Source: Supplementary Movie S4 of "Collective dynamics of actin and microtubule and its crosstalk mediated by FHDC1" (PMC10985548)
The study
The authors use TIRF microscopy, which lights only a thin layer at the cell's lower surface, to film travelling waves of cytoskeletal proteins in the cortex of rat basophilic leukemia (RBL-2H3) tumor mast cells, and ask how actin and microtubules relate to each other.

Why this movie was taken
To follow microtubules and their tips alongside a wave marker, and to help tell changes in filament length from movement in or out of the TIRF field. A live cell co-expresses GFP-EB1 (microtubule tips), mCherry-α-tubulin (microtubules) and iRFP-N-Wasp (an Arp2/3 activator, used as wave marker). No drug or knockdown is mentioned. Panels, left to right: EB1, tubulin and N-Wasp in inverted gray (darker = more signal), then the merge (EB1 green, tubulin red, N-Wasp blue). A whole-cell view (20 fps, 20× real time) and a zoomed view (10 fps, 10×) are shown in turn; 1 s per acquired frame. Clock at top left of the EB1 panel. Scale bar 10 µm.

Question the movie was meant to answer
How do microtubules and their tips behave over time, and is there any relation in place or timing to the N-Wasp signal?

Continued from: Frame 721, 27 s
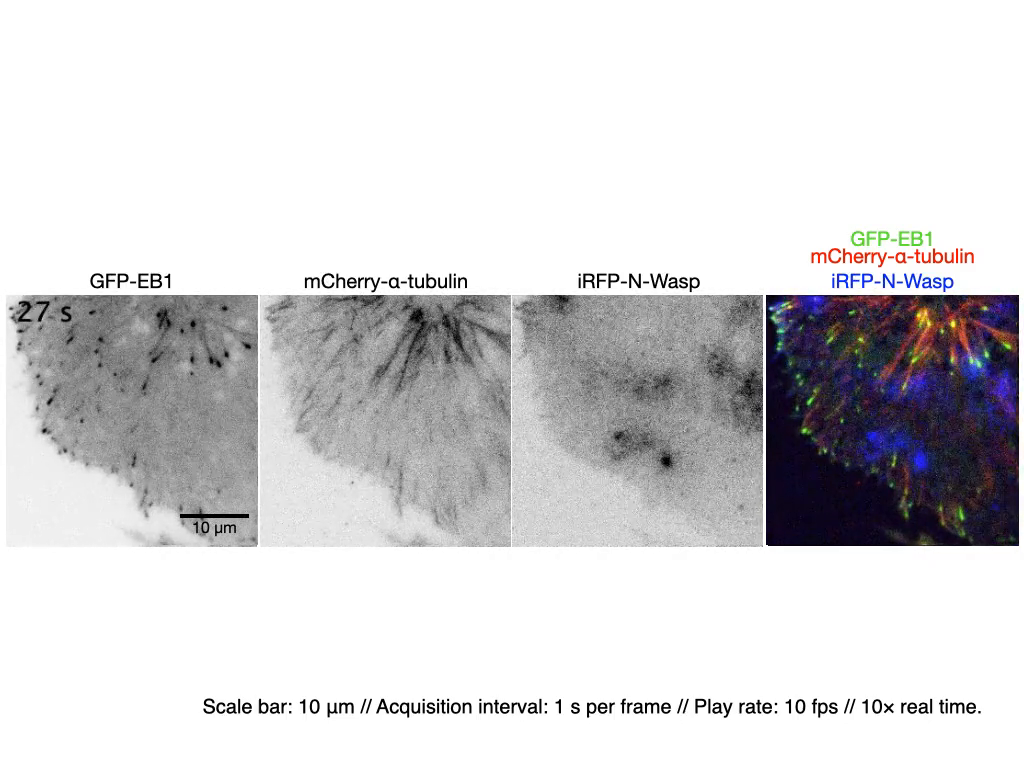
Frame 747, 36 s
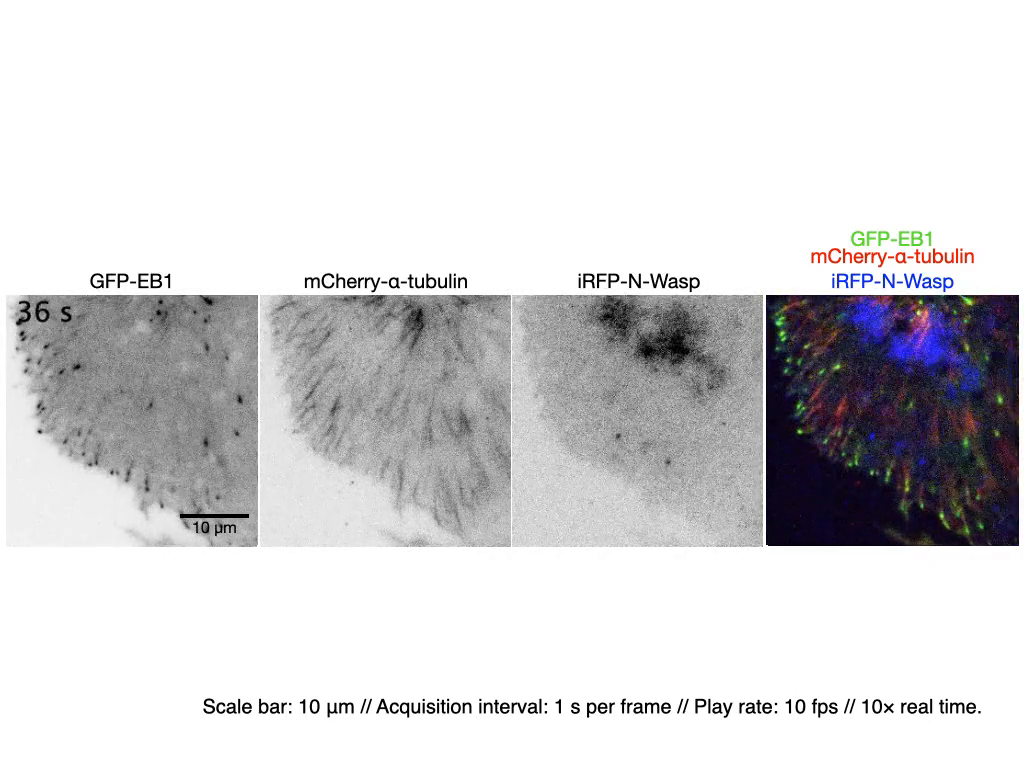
The cortex exchanges its microtubule-poor zone from outside to inside again, and this replay helps time the recovery. Across the lower cortex, N-Wasp has fallen by about 25-28 s, but filament signal mostly starts to rise at 32-36 s. Local recovery therefore trails N-Wasp loss by about 5-12 s, which would fit Arp2/3-built actin that outlasts N-Wasp and then disassembles, though actin is not imaged. Around the two fixed puncta nearer the flank, diffuse N-Wasp is nearly gone by 30 s, yet filaments are still sparse at 36 s, later than on the eared side. The band was strongest there, so the puncta themselves need not be the cause.

Closer in, N-Wasp strengthens into an arc by 32 s and closes around the aster. Most interior comets have disappeared by 31-32 s, but a tubulin stub remains under N-Wasp at 36 s. Its visible ends lack clear comets, so they have probably stopped growing, or their tips have left the TIRF layer. Meanwhile comets stay abundant along the margin, and a few lie behind the arc on the eared side: growth is suppressed or hidden only locally.

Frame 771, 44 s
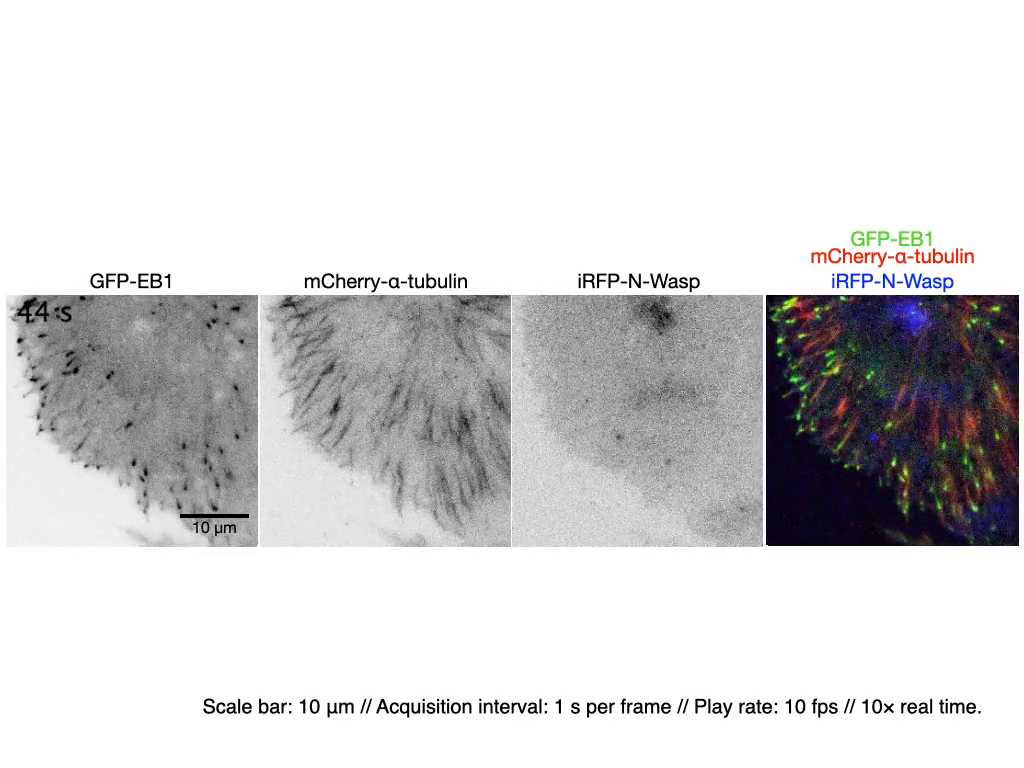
The cortex behind the dying wave is becoming excitable again while its microtubules are still close to the membrane. N-Wasp collapses to one small patch at the aster's centre by 44 s, and the eared-side fragment fades by about 41-42 s. A weak patch in the lower cortex comes and goes around 36-42 s, then a faint band appears by 44 s about 11 µm from the central patch, along with another weak patch at the lower margin. These separated sites suggest local recovery from refractoriness, with some attempts fading out, rather than one travelling front.

Filaments are still sharpening at the faint band, as expected if exclusion follows N-Wasp with a lag. This replay stops here, but the whole-cell view showed the outcome: the same site became a strong patch by 45-48 s and lost its filaments by about 52 s. Comets multiply along the flank and lower margin, so tip growth accompanies the probable resettling. The aster's stub dims, but faint streaks still cross parts of the inner gap at 44 s. Some outer segments are therefore probably still connected to the aster through lattice held farther from the membrane, although severing of others remains possible.

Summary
This mast cell keeps a radial microtubule array growing under a cortex that is repeatedly crossed by N-Wasp waves. From 0 to about 200 s in the whole-cell view, N-Wasp patches form, merge, travel at about 1 µm/s and fade. Most sites are revisited at irregular intervals of roughly 30-57 s (median 48 s). Where N-Wasp arrives, filaments and EB1 comets in the TIRF layer thin within seconds; they return after it leaves. When N-Wasp is scarce, at 172-180 s, the array is almost without gaps.

The zoom replays one event, 18-44 s, so its loops are not independent repeats. At 18 s the aster has long arms. N-Wasp bands across the lower cortex at 20-22 s, and microtubules there are mostly gone by 24-26 s. The front then moves inward, stripping the aster to a stub by 36-37 s, while outer filaments return from about 31 s and sharpen by 44 s. Probably Arp2/3-built actin, not imaged here, lifts filaments or stops their growth. EB1-marked polymerisation continues along most of the margin throughout. The two views' scale bars disagree by about a quarter, so lengths and speeds are approximate.

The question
The movie answers partly. The relation to N-Wasp is clear: microtubules and comets overlap arriving N-Wasp briefly, thin about 2-4 s later, are lowest about 5-7 s after N-Wasp peaks, and begin to reappear about 5-12 s after it falls. Another cell of the study, labelled for tubulin and N-Wasp, shows the same delay. It fits published mast-cell timing, where N-Wasp leads F-actin by about 5 s (PMC11378572). The mechanism is less clear, but lifting is favoured. Recovery is broad, fast, outside-first and often without comets at inner ends, too quick for comets moving 0.2-0.3 µm/s. Some plus ends also keep growing while the lattice behind them dims. Shrinkage of other filaments is not excluded. Cause is untested, because nothing was perturbed.

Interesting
First, EB1 comets on the aster arms move outward at about 0.3 µm/s into the arriving N-Wasp. They dim from 29 s and most are gone by 32 s, while tubulin behind them is already fading and none is seen to turn back. This suggests the arms are lifted while still growing, rather than shrinking from their tips. Confidence is moderate, because filaments overlap and tips could shrink once out of view. Alternating TIRF with widefield or 3D imaging, with an actin marker, would test it.

Second, small N-Wasp puncta stay fixed while the band passes, are brightest around its passage, then dim; filaments near them return late. In these cells Arp3 puncta that follow N-Wasp also assemble and disassemble without moving (PMC11378572), but whether these are such sites, adhesions or endocytic sites is a guess. I am fairly sure of the behaviour, not the identity; co-imaging clathrin, paxillin and a Cdc42 sensor would test it.

Third, the wave slows and dies beside the aster, while behind it one weak patch flickers at 36-42 s and fails, and a faint band at 44 s grows into a strong patch by 48 s that clears filaments a second time. This could reflect local refractoriness ending at different moments, or central cortex that is hard to excite. Confidence is moderate for refractoriness and low for any aster effect. Optogenetic Cdc42 activation at chosen delays, with and without nocodazole, would test both.

